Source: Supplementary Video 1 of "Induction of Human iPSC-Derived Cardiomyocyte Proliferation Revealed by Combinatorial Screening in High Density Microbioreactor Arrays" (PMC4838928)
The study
The authors build a microfluidic chip with 8100 small culture chambers and use it to test combinations of four factors (CHIR99021, Purmorphamine, IGF-1, FGF-2) on proliferation of cardiomyocytes derived from human pluripotent stem cells.

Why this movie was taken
It documents the cells in the chip before the factors are applied. Cardiomyocyte populations from the human iPSC line C32 (day 15 of differentiation, typically about 80% cTnT+ cardiomyocytes and 20% non-myocytes, mostly CD90+ stromal cells) were dissociated, seeded on gelatin in alpha-MEM with 10% FBS and given about 3 days to attach, with daily medium exchange. Single panel, apparently phase contrast with no fluorescent marker; the colour tint reports nothing. Chambers are 0.513 mm in diameter by design; the large round outline is presumably one chamber's wall. No clock or scale bar is printed; frame interval and duration are not stated. The exact day is inferred from the text.

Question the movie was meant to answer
After the attachment period in the chip, what state are the cells in, and how do they behave?

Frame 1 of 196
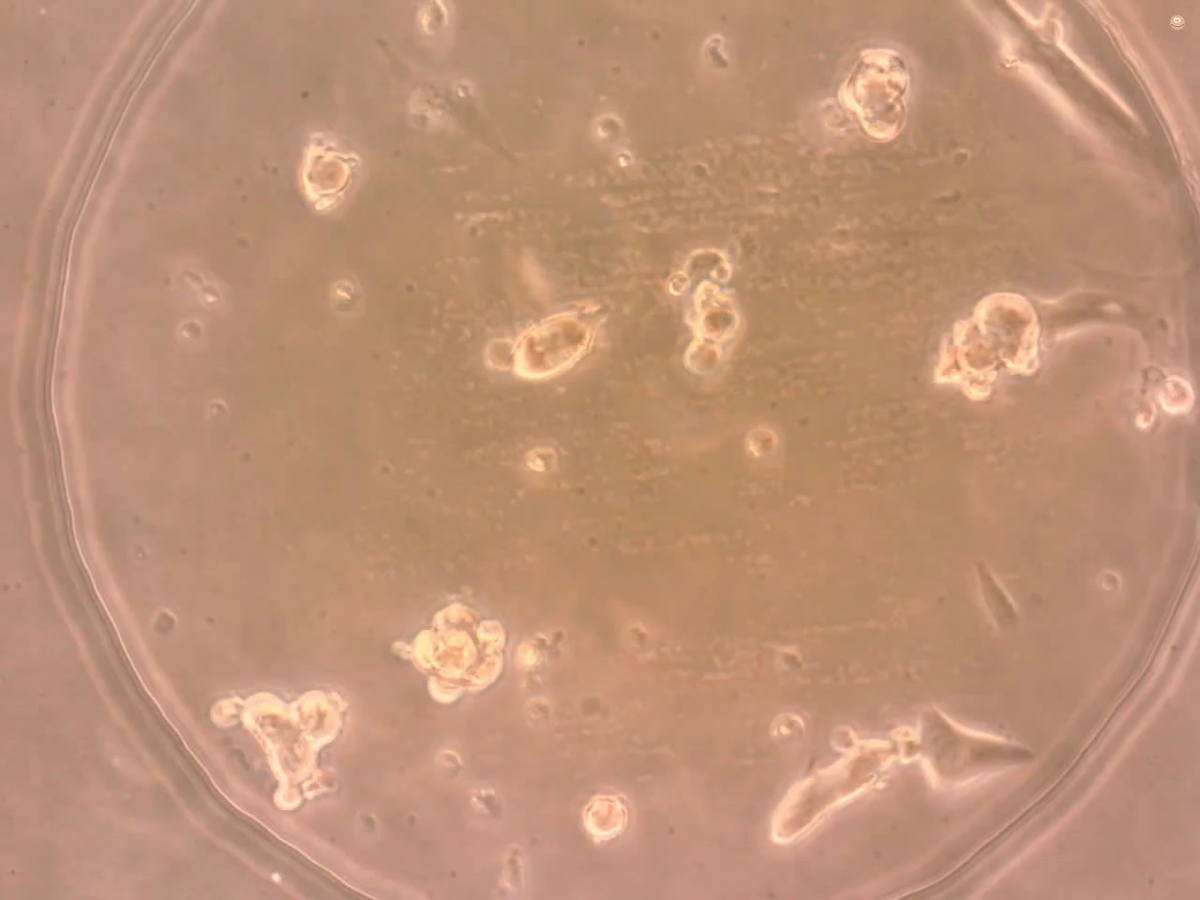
This chamber holds a small mixed population of human iPSC-derived heart cells: mostly cardiomyocytes, plus a minority of stromal cells, which cannot be told apart with certainty without a marker. After dissociation the cells have to rebuild integrin adhesions to gelatin, and cardiomyocytes also re-form cadherin and gap junctions with neighbours. Immature cardiomyocytes typically fire spontaneously: each action potential lets calcium in, the sarcoplasmic reticulum releases more, and the myofibrils shorten. Coupled cells then contract together. The experiment will later ask whether Wnt activation (CHIR99021), hedgehog activation (Purmorphamine), IGF-1 and FGF-2 push such cells to divide; here none has been given.

The culture is sparse and only partly spread. Many cells sit in compact clumps of a few rounded, phase-bright cells, such as the rosette in the close-up, so they have either held to each other more strongly than to the gelatin or never fully separated. A few have flattened into thin spindles or triangles, mainly near the chamber wall, and these could be stromal cells or well-attached cardiomyocytes. Small round bodies between them are probably dead cells or fragments left from dissociation. A still frame cannot show whether any cell is beating; rhythmic shortening in the coming frames would identify working cardiomyocytes.

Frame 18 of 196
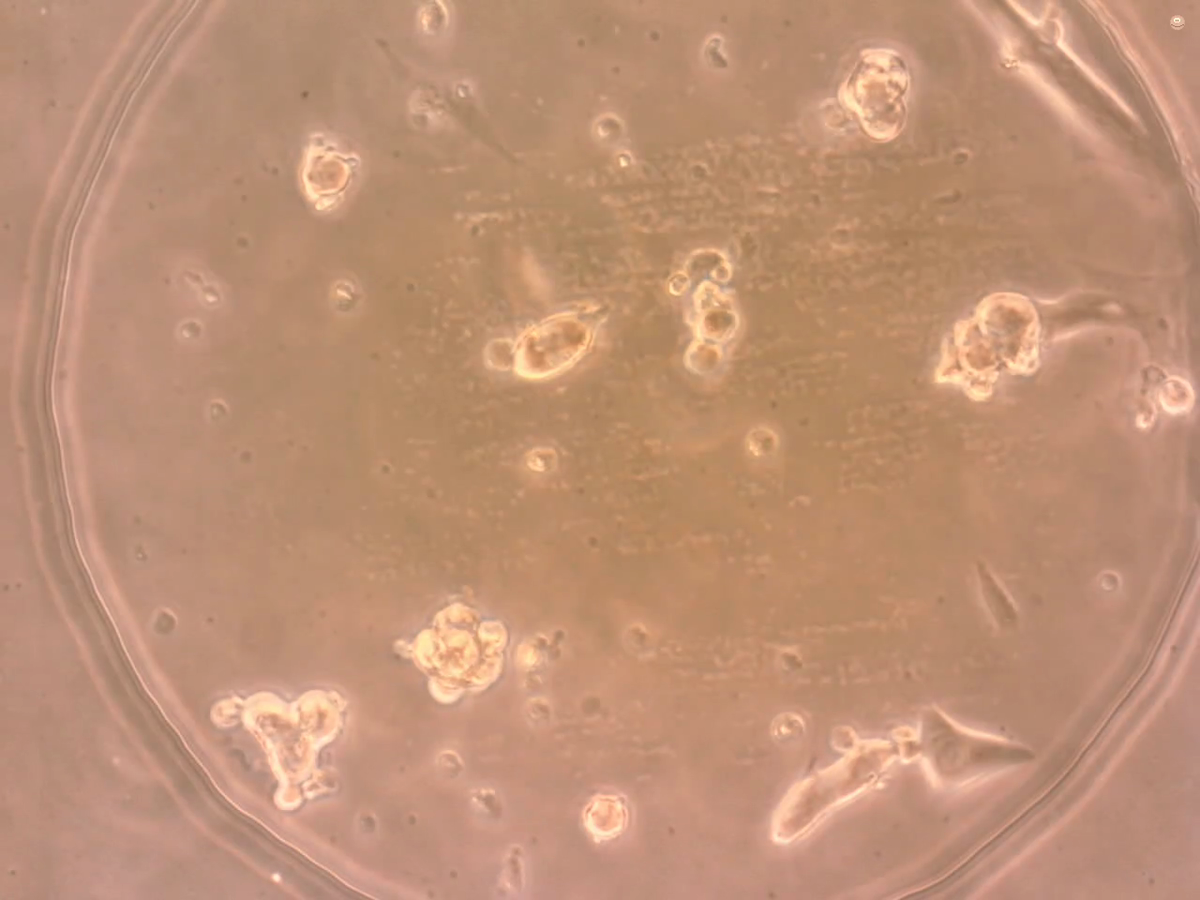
Several cardiomyocyte groups are already beating, each at its own moment, so the cells have working excitation-contraction coupling before any factor is given. The movements are small, about a micrometre or less. The elongated-triangular pair twitches almost at once: their contact is pulled toward the triangular cell from frame 2 and recoils from frame 8. The heart-shaped clump contracts at about frames 3 to 5 and relaxes from 12. The rosette starts the movie contracted and springs back by about frame 5. A small compact clump across the chamber from the pair gives a weaker twitch around frame 9, and the wall-side clump starts to shorten near frame 15.

In each case calcium has presumably been released onto the myofibrils and then cleared, though phase contrast shows only the motion. Five groups moving in turn, rather than together, means that no shared impulse crosses the bare substrate between them, as expected where no cell contact allows gap-junction coupling.

The lone spindle and the loose round bodies show no such twitch, so flow or stage movement is not the cause. No cell crawls or divides. The twitches also suggest that this is a short recording at or near video rate.

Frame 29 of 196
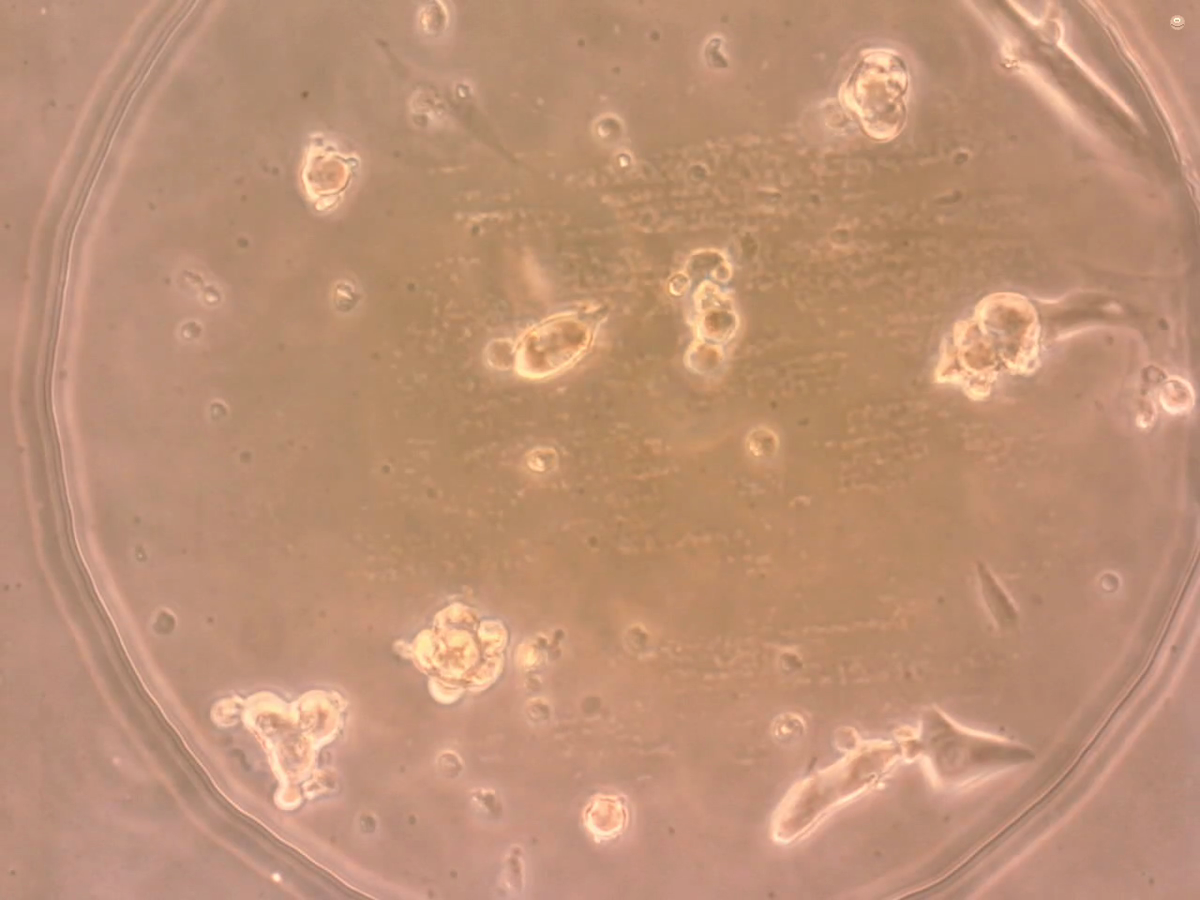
The cell groups keep taking turns to beat. The rosette contracts at about frames 20 to 22, its lobes shifting together toward the small lobe that projects from one side, and recoils by frame 29. The small compact clump across the chamber twitches over nearly the same frames. The wall-side clump relaxes between about frames 22 and 26, and the heart-shaped clump rests.

The elongated-triangular pair stays relaxed until the last frame or two, when the contact again starts to move toward the triangular cell. That is about 27 frames after its first twitch, or roughly 0.9 seconds if this is 30 frames per second. Single human iPSC-derived cardiomyocytes filmed elsewhere beat at about 12 to 66 per minute (PMC3984432), so a rhythm near this range is plausible, but the true frame interval is not known.

A quick pull, a short hold and a return to the same shape is what calcium release and clearance should give, and it argues against crawling. The rosette shows that rounded cells with little spread area can still shorten.

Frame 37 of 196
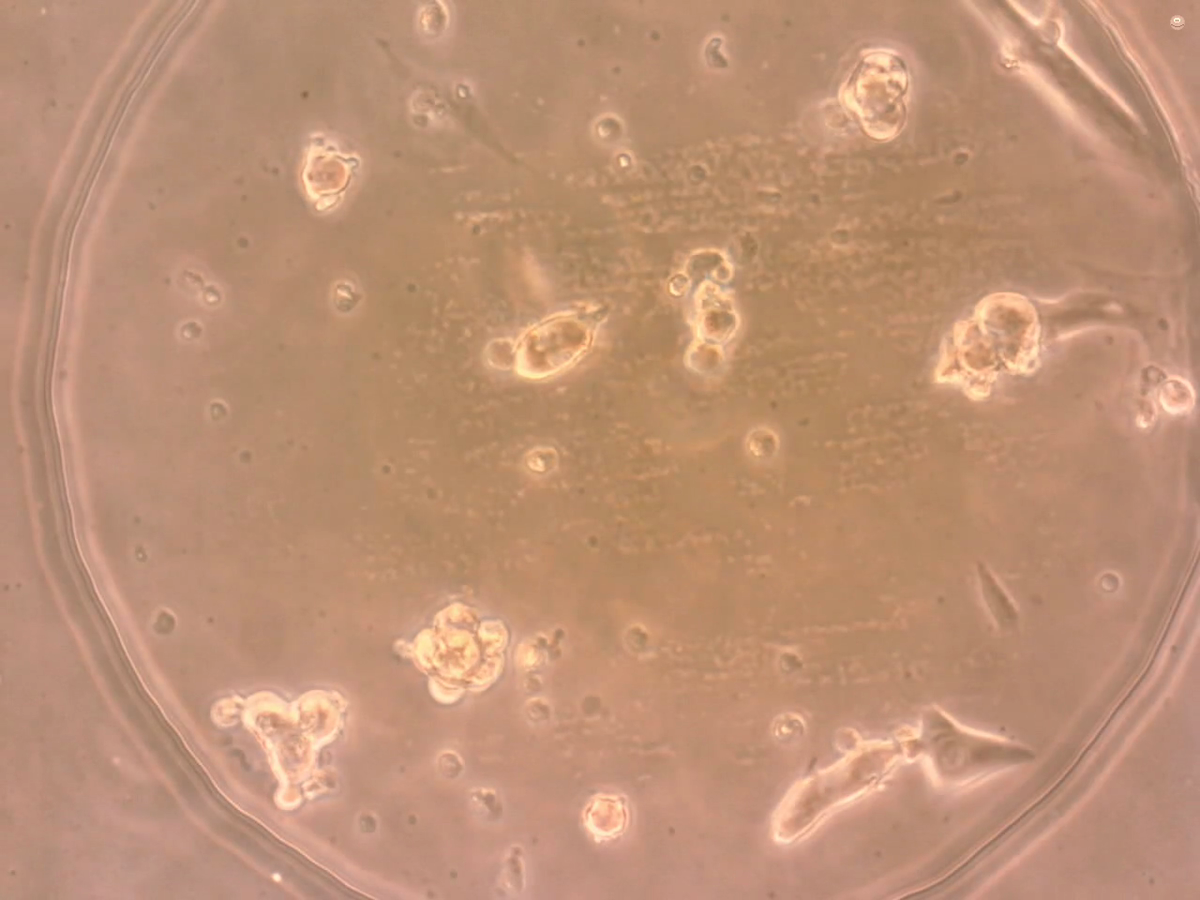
The elongated-triangular pair contracts and stays contracted. Between about frames 28 and 31 their contact is drawn roughly a micrometre toward the triangular cell, the near edge of that cell moves inward, and its far tip stays anchored. The position holds through frame 37.

The direction shows where the force probably arises. The elongated cell's far end moves much less, so this cell gets slightly longer and its bent middle straightens, while the distance from the contact to the triangular cell's tip shortens by about 2%. The triangular cell, or a small cell body at the junction, is therefore the likelier cardiomyocyte, and the elongated cell looks mainly pulled. It could still be contracting too, but not hard enough to shorten.

The other groups are relaxed or finishing recoil: the rosette, the heart-shaped clump and the small compact clump show no new twitch, and the wall-side clump rests between beats. One group contracting alone again means that these groups are not electrically joined.

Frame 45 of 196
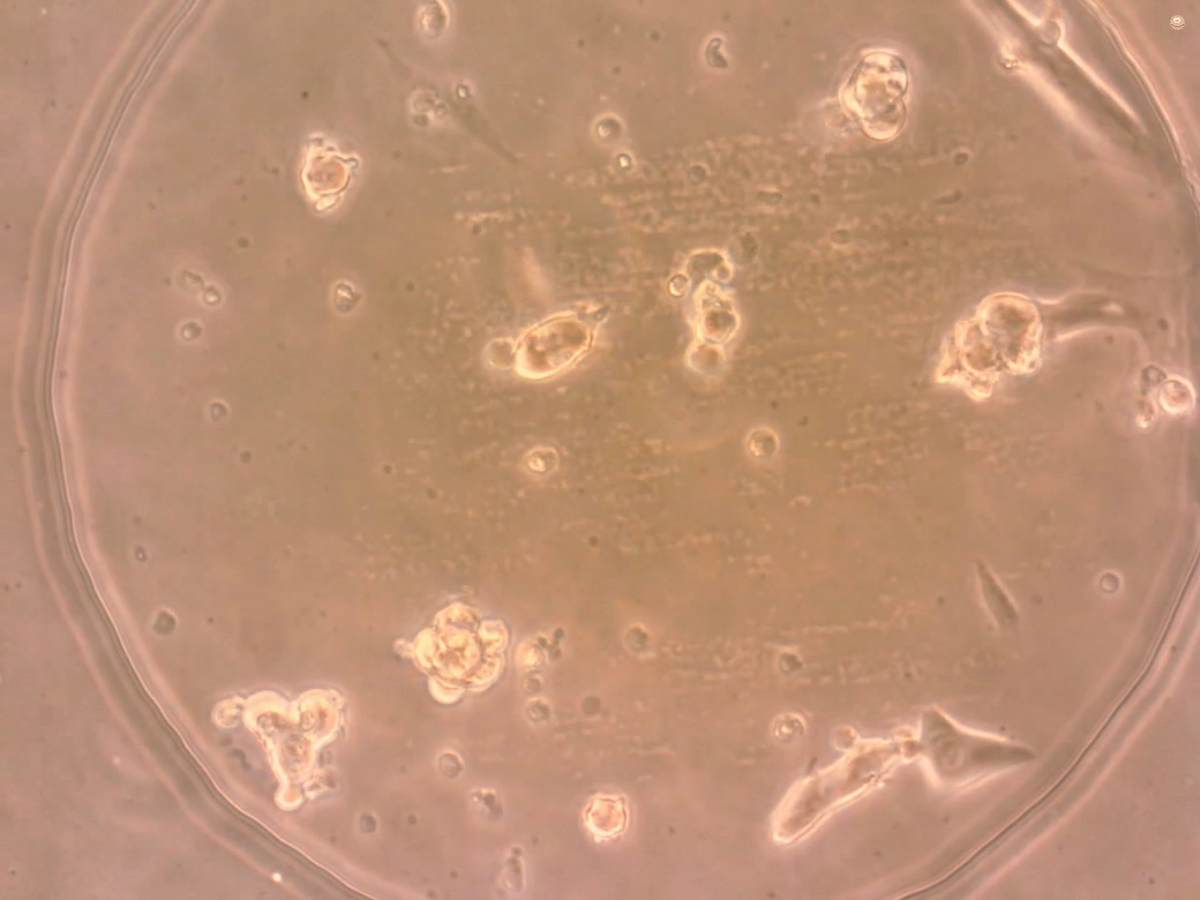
Activity passes from one group to others. The elongated-triangular pair relaxes at about frames 39 and 40, the contact springing back away from the triangular cell. The wall-side clump then contracts at about frames 41 to 44, the heart-shaped clump at 42 to 45 and the small compact clump across the chamber at 44 and 45. The rosette rests, and the loose round bodies do not twitch.

In the wall-side group, the rounded cells and the near edge of the flattened neighbour draw toward each other. The clump therefore transmits force to that spread cell, which may be contracting itself or only being pulled. Contact alone does not show that gap junctions have formed.

Three groups contracting within a few frames could look like synchrony, but each had a different lag from its last beat: about 27 frames for the wall-side clump, 40 for the heart-shaped clump and 22 for the small one. Separate pacemakers whose phases happen to meet are the simpler reading.

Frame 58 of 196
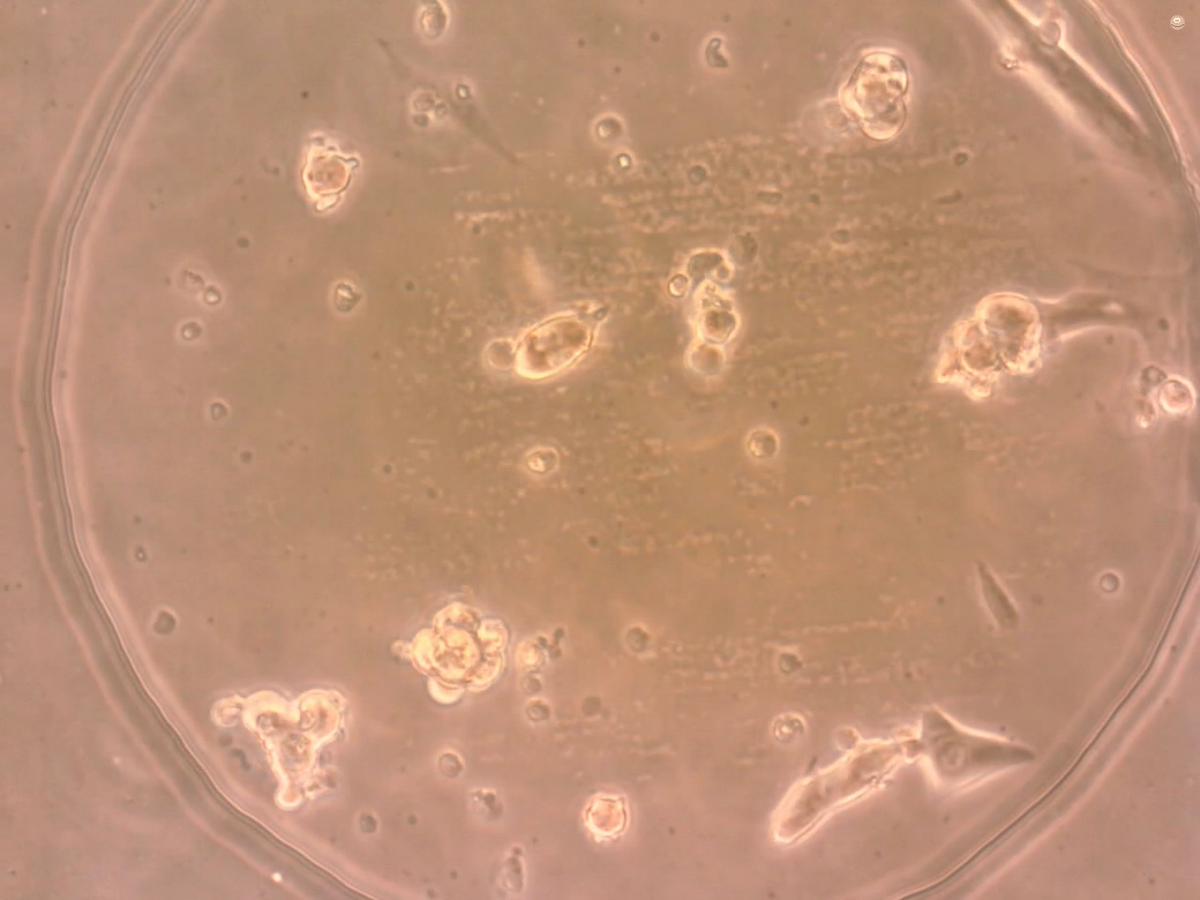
The groups beat out of step. The wall-side clump, the heart-shaped clump and the small compact clump all relax at about frames 49 to 53. As they let go, the rosette contracts at frames 52 and 53 and stays contracted to the end. The elongated-triangular pair starts its next contraction at about frames 56 to 58, its contact moving again toward the triangular cell.

This separates the timing of neighbouring groups. The rosette shortens while the heart-shaped clump close beside it lengthens, which would not happen if they shared current through gap junctions. Their own pacemaker currents must set the time of each beat.

The loose round bodies between them hold their places through these opposite movements. They serve as a passive reference, showing that medium flow does not drive the motion and that the force comes from the cells. No cell spreads, detaches or divides.

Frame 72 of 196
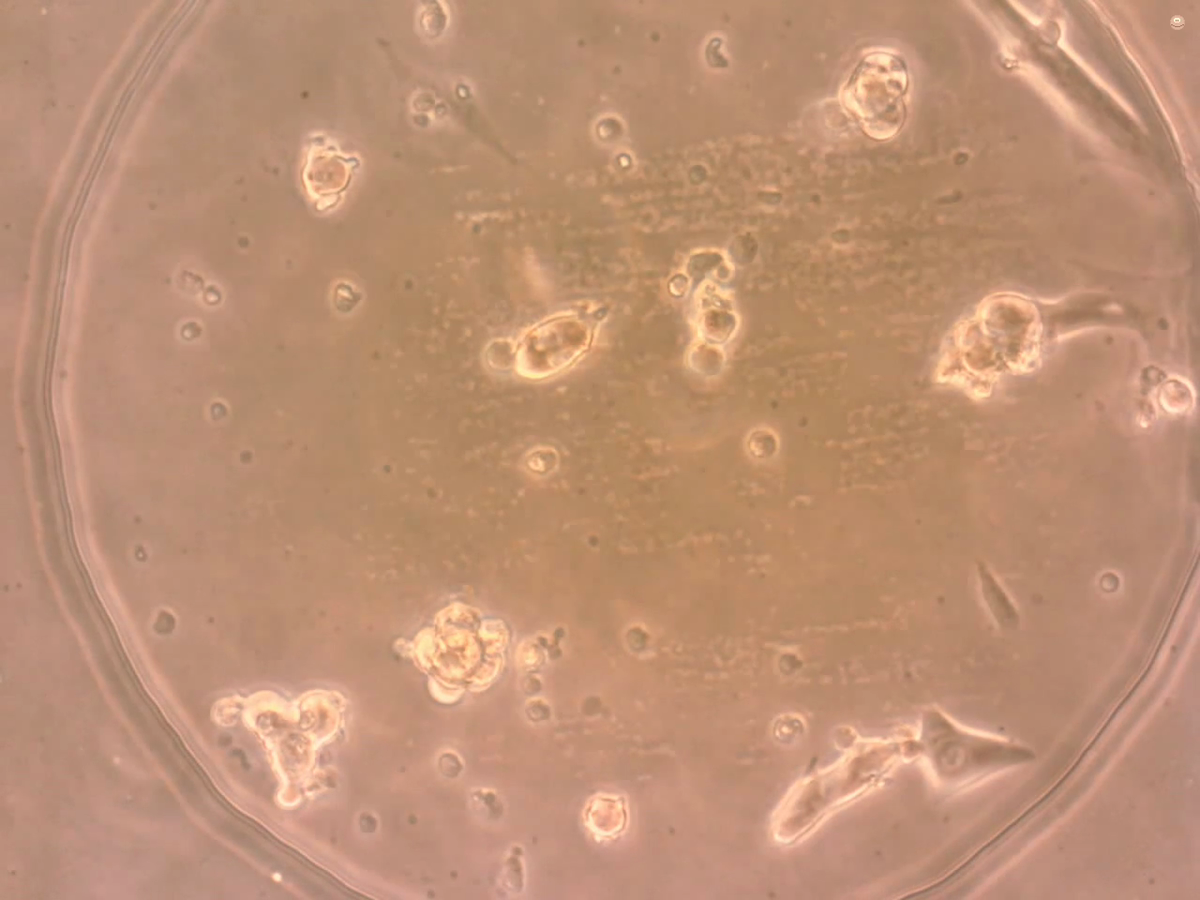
The elongated-triangular pair completes another twitch, with its contact held toward the triangular cell from about frame 60 and recoiling by about frames 65 to 67. The rosette relaxes over about frames 60 to 66, more gradually than it shortened. Slow relaxation is common in immature cardiomyocytes, where calcium is cleared slowly, but here only the mechanical recoil is seen.

The small compact clump across the chamber gives a quick twitch from frame 63 to about 69, and the wall-side clump starts to contract at frames 71 and 72. The heart-shaped clump rests throughout, consistent with its slower rhythm so far.

The small clump has now beaten at intervals of roughly 16 to 22 frames, while the pair and the wall-side clump take about 27 to 29. Different intrinsic rates in one chamber fit a mixture of uncoupled immature cells. Isolated stem-cell-derived cardiomyocytes elsewhere also vary widely in beat interval (PMC8178324).

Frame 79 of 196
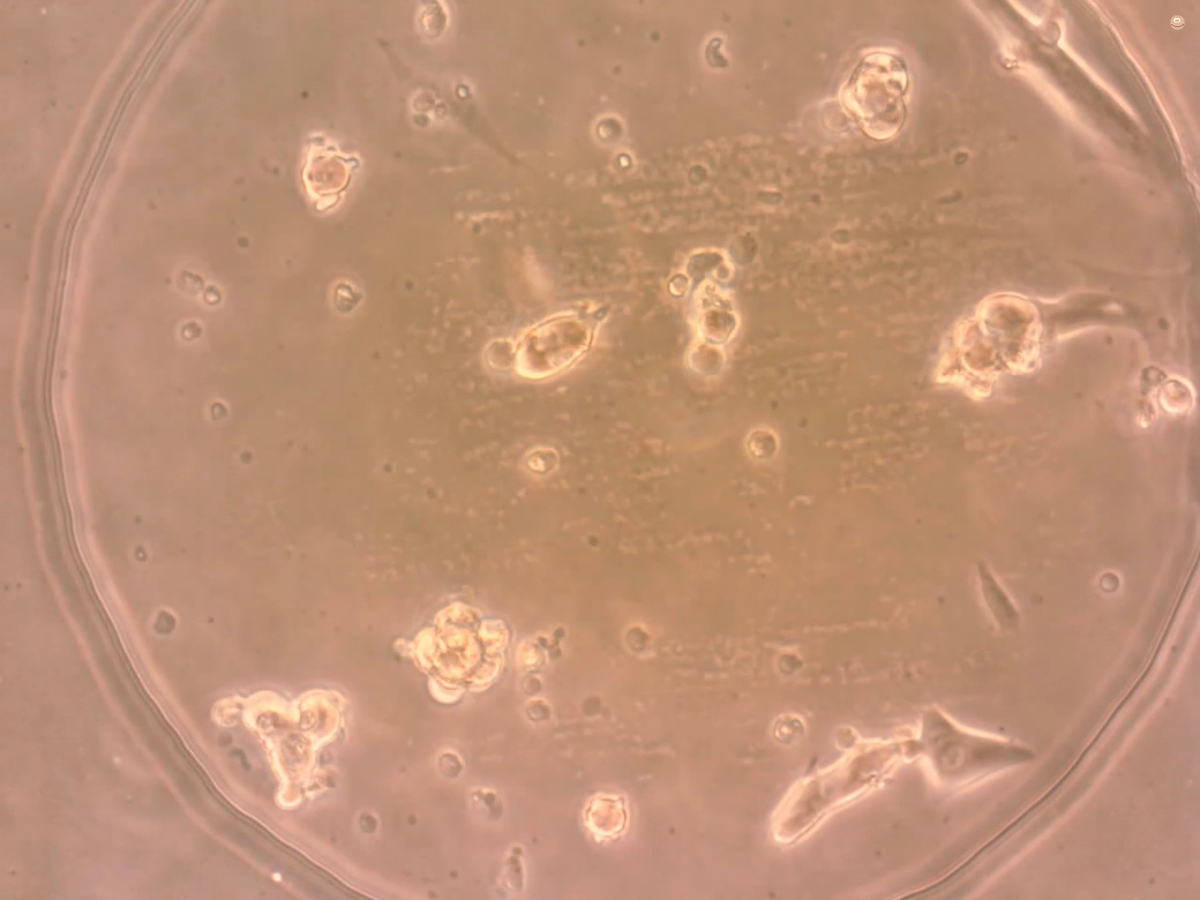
The wall-side clump holds its contraction for most of this interval and begins to relax at about frame 78 or 79. At frame 79 the elongated-triangular pair and the heart-shaped clump each begin their next contraction, while the rosette and the small compact clump are still near rest.

The triangular cell has spread enough to show what is probably its nucleus, so it has built working adhesions to the gelatin. Firm anchorage also explains the pattern of its beats: its far tip stays fixed, so shortening appears as an inward pull on its free edge and on the elongated cell. Spreading therefore does not mark it as stromal. A contracting, well-attached cardiomyocyte is the better reading, though only a marker such as cTnT could settle it.

The pair and the heart-shaped clump starting together here is probably a coincidence of phase, because their earlier contractions were well apart.

